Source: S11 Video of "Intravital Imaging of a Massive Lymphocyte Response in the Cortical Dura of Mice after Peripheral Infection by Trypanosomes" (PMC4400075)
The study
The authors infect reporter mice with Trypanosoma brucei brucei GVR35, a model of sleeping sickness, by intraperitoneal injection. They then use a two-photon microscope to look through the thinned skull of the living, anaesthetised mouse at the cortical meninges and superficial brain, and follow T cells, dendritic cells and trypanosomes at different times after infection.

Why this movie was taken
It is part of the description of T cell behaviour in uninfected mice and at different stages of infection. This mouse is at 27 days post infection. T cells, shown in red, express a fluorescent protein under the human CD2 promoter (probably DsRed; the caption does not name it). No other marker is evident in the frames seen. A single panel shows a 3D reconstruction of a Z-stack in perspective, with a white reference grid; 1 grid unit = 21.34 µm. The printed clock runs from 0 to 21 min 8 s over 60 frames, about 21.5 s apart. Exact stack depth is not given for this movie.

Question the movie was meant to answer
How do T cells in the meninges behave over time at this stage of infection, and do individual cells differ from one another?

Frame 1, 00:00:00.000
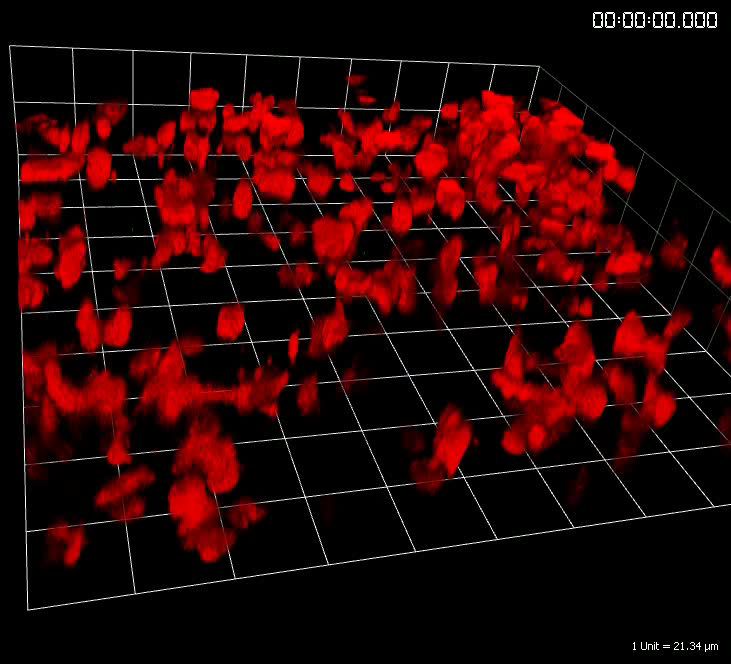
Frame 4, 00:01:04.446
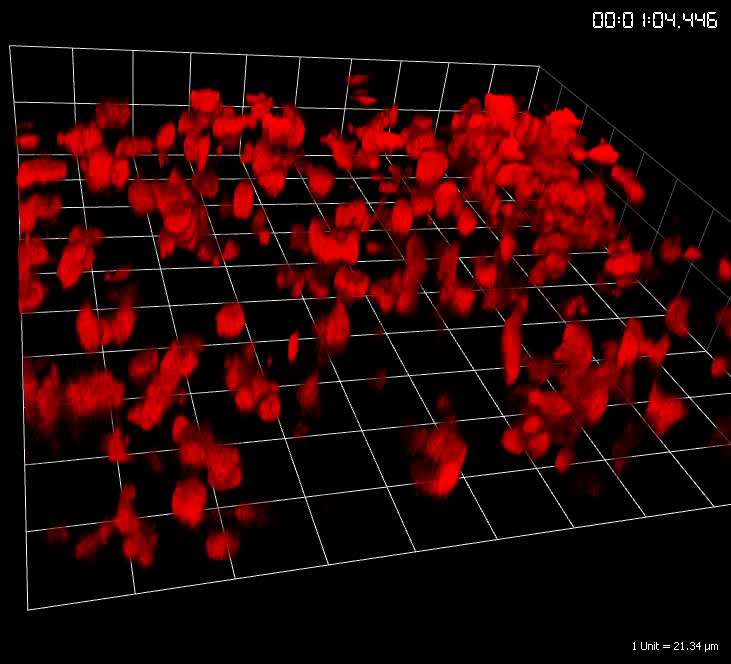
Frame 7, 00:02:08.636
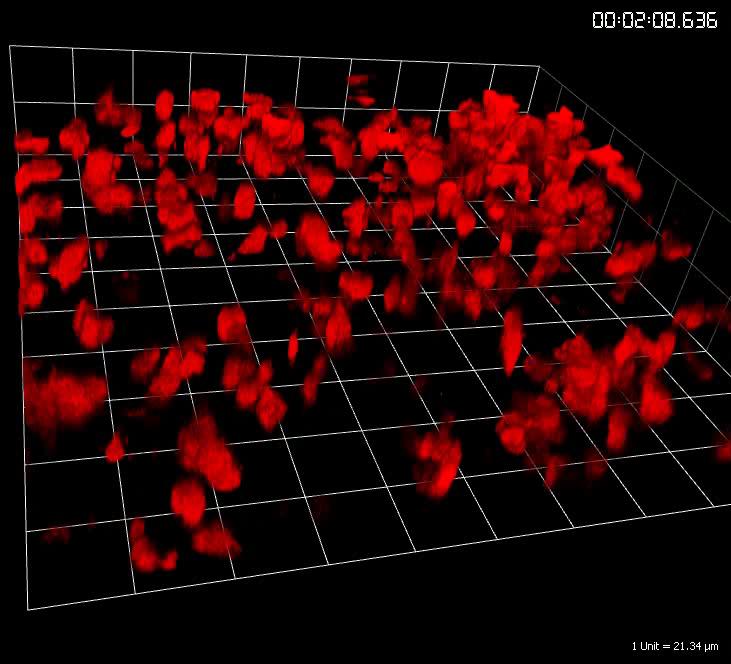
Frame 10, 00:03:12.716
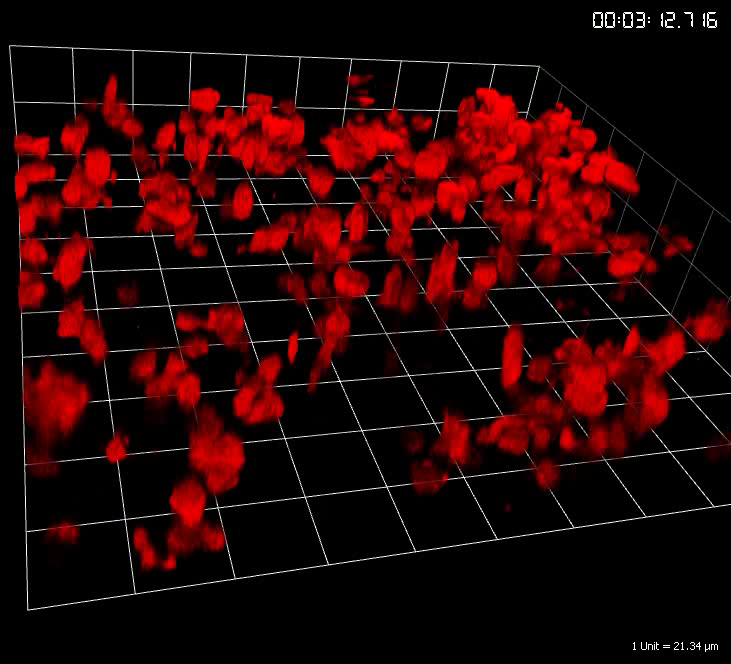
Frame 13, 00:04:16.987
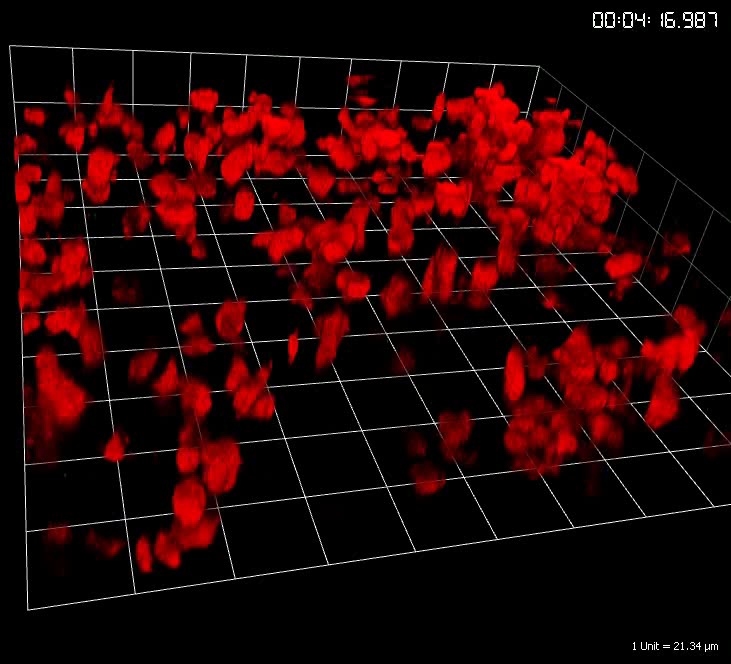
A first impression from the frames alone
One T cell shuttles back and forth on a single narrow track instead of patrolling or arresting. Seen: the cell keeps the same upright, slender form and the same narrow path all through. It slides about 15 µm one way and back, with reversals logged near 1:45, 4:40, 7:10, 10:00, 12:00, 15:00 and 17:10. Before at least some runs its leading end sharpens, and the rear catches up afterwards. Neighbours regroup around it without sharing the rhythm. Established: polarised lymphocytes can swap front and rear, and confinement guides them along one axis. Inference: this is a third motility class, confined but not arrested, with a fairly regular reversal interval of about 5.4 min per cycle. The cell may sit in a collagen gap, along a small vessel, or between two attractive partners. A standard displacement measure would wrongly score it as stationary.

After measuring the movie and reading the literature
T cell shuttling end-to-end in infected brain lining
In the brain lining of one mouse with sleeping sickness, one T cell moves up and down the same short path about every five minutes for the whole 21-minute movie, while nearby still cells do not move with it; what sets the two ends of the path is not known.

What makes the two ends of the path cannot be tested here: the movie shows one red channel, without collagen, vessels or dendritic cells. What can be tested is the movement.

At the edge of the near group, one slender upright T cell moves up and down the same path for all 21 minutes. Its kymograph is an unbroken zig-zag with seven turns near the same two ends. The first reader's reversal times hold. Half-cycles average 2.57 min with 16% variation. A camera fitted to the printed grid gives about 11-18 um per traverse, depending on the unseen depth component (my calculation). Path is long, net displacement almost nil. Top and bottom edges travel together (r 0.81), so this is mainly a body moving, with some stretching at the start of upward runs.

The microscope is not doing it. Across 12 reference cells the median shift at this rhythm is 0.06 px, against 14.7 px for the cell. One measurement leans the other way: brightness of the rest of the field varies by about 3% and weakly follows the cell (r 0.33, p 0.085; one quadrant p 0.03 uncorrected). That cannot displace one cell by 40 px, but I have not explained it.

Is the regularity special? Confined random walks match the two-cycle score in at most 0.07% of runs, about 0.1 expected among an assumed 150 cells; the score was chosen after seeing the cell. A walker that simply turns at two walls matches it every time. So the timing suggests persistence plus two ends, not a clock.

The count is small: one clear cell among 78-96 separable blobs. A second cell at the left face extends and withdraws four times, about every 6 min, on another axis. It is cut by the volume edge and only probable. Of five other movies opened, none shows a case; only S13 is a fair comparison.

The source paper cites S11 for the larger fraction of moving cells. The text I read and Figs 1, 5-9 and S5 Fig report numbers, speed and displacement, not reversals. The nearest paper I opened reports T cells moving back-and-forth for tens of minutes in inflamed lung, and pole-to-pole motion is established on microlanes for cancer cells. What remains new is one measured, regular, two-ended case in infected dura. A third motility class, its frequency and its cause are not shown. Original stacks with second-harmonic collagen would be the next test.

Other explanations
1. Stage, breathing or heating motion, <3%: reference shift 0.06 px against 14.7 px. The weak brightness co-variation (p 0.085) is the only measurement leaning this way; it cannot move one cell by 40 px.
2. Two cells alternating in view, ~5%: against it, the unbroken band and joint edge movement; for it, contacts in frames 1-3 and 25-33. Needs the stacks.
3. Anchored cell that stretches, ~6%: some stretch at the start of upward runs, but both ends travel together.
4. Ordinary confined wandering picked from many cells, ~10%: a harmonic fit alone would be weak evidence (0.2-0.4% per simulated track); the two-cycle score is rarer.
5. Passive transport by slow local vessel or lymphatic movement, ~2%: neighbours stay still; no vessel marker.
Within the favoured account: an intrinsic ~5 min polarity oscillator is not excluded but not needed (7 turns, 1 cell). A third motility class is not shown by 1 clear plus 1 probable cell.

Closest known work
Nearest: PMC5647329 (opened, passages). Effector T cells in inflamed mouse lung, two-photon; some moved back-and-forth for tens of minutes, then straight. Same: T cells, inflamed tissue, long back-and-forth with low displacement. Differs: lung; the passages I read give no period and no fixed two-ended track.
PMC7153896 (opened, passages). Quasi-periodic pole-to-pole migration of MDA-MB-231 cells on microlanes, repolarising at the ends, period growing with lane length. Same: run, stop, repolarise. Differs: in vitro, cancer cells, lanes 70-270 um, reversal ~100 min, and no periodic motion on the shortest lanes.
PMC4400075 (source, opened) and PMC5595162 (opened, passages): shuttling not found in what I read.
PMC7380942 (opened, passages): RhoGTPase oscillation at cell edges; no reversing cell in what I read.
PMC6510777 (T cells in packed microchannels; not opened).
LEFT AS NEW: a measured, regular, two-ended to-and-fro of one T cell in infected dura.

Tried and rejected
Field drift: rejected. Field brightness cycle as the cause: weak co-variation, p 0.085, too small to explain the motion. Pure depth motion: not favoured. Whole-field harmonic scan of S11: the target is the largest cluster (positive control) and the left-edge cell is flagged. Other flagged places viewed: (228,322) changes shape without travelling; (450,445) and (230,545) are cells merging and separating; (330,340) slow shape change. (39,388), (20,198) and spots near (367-394,150) were not followed up cell by cell and are not counted. Scans of S9 (11 blocks over R2 0.6, maximum 0.78, no cluster), S12 (3 blocks, maximum 0.64, no cluster), S10 and S13 (no cluster); S13 was scanned at half resolution. Harmonic R2 alone as proof of periodicity: rejected as too permissive. Internal clock: not needed.

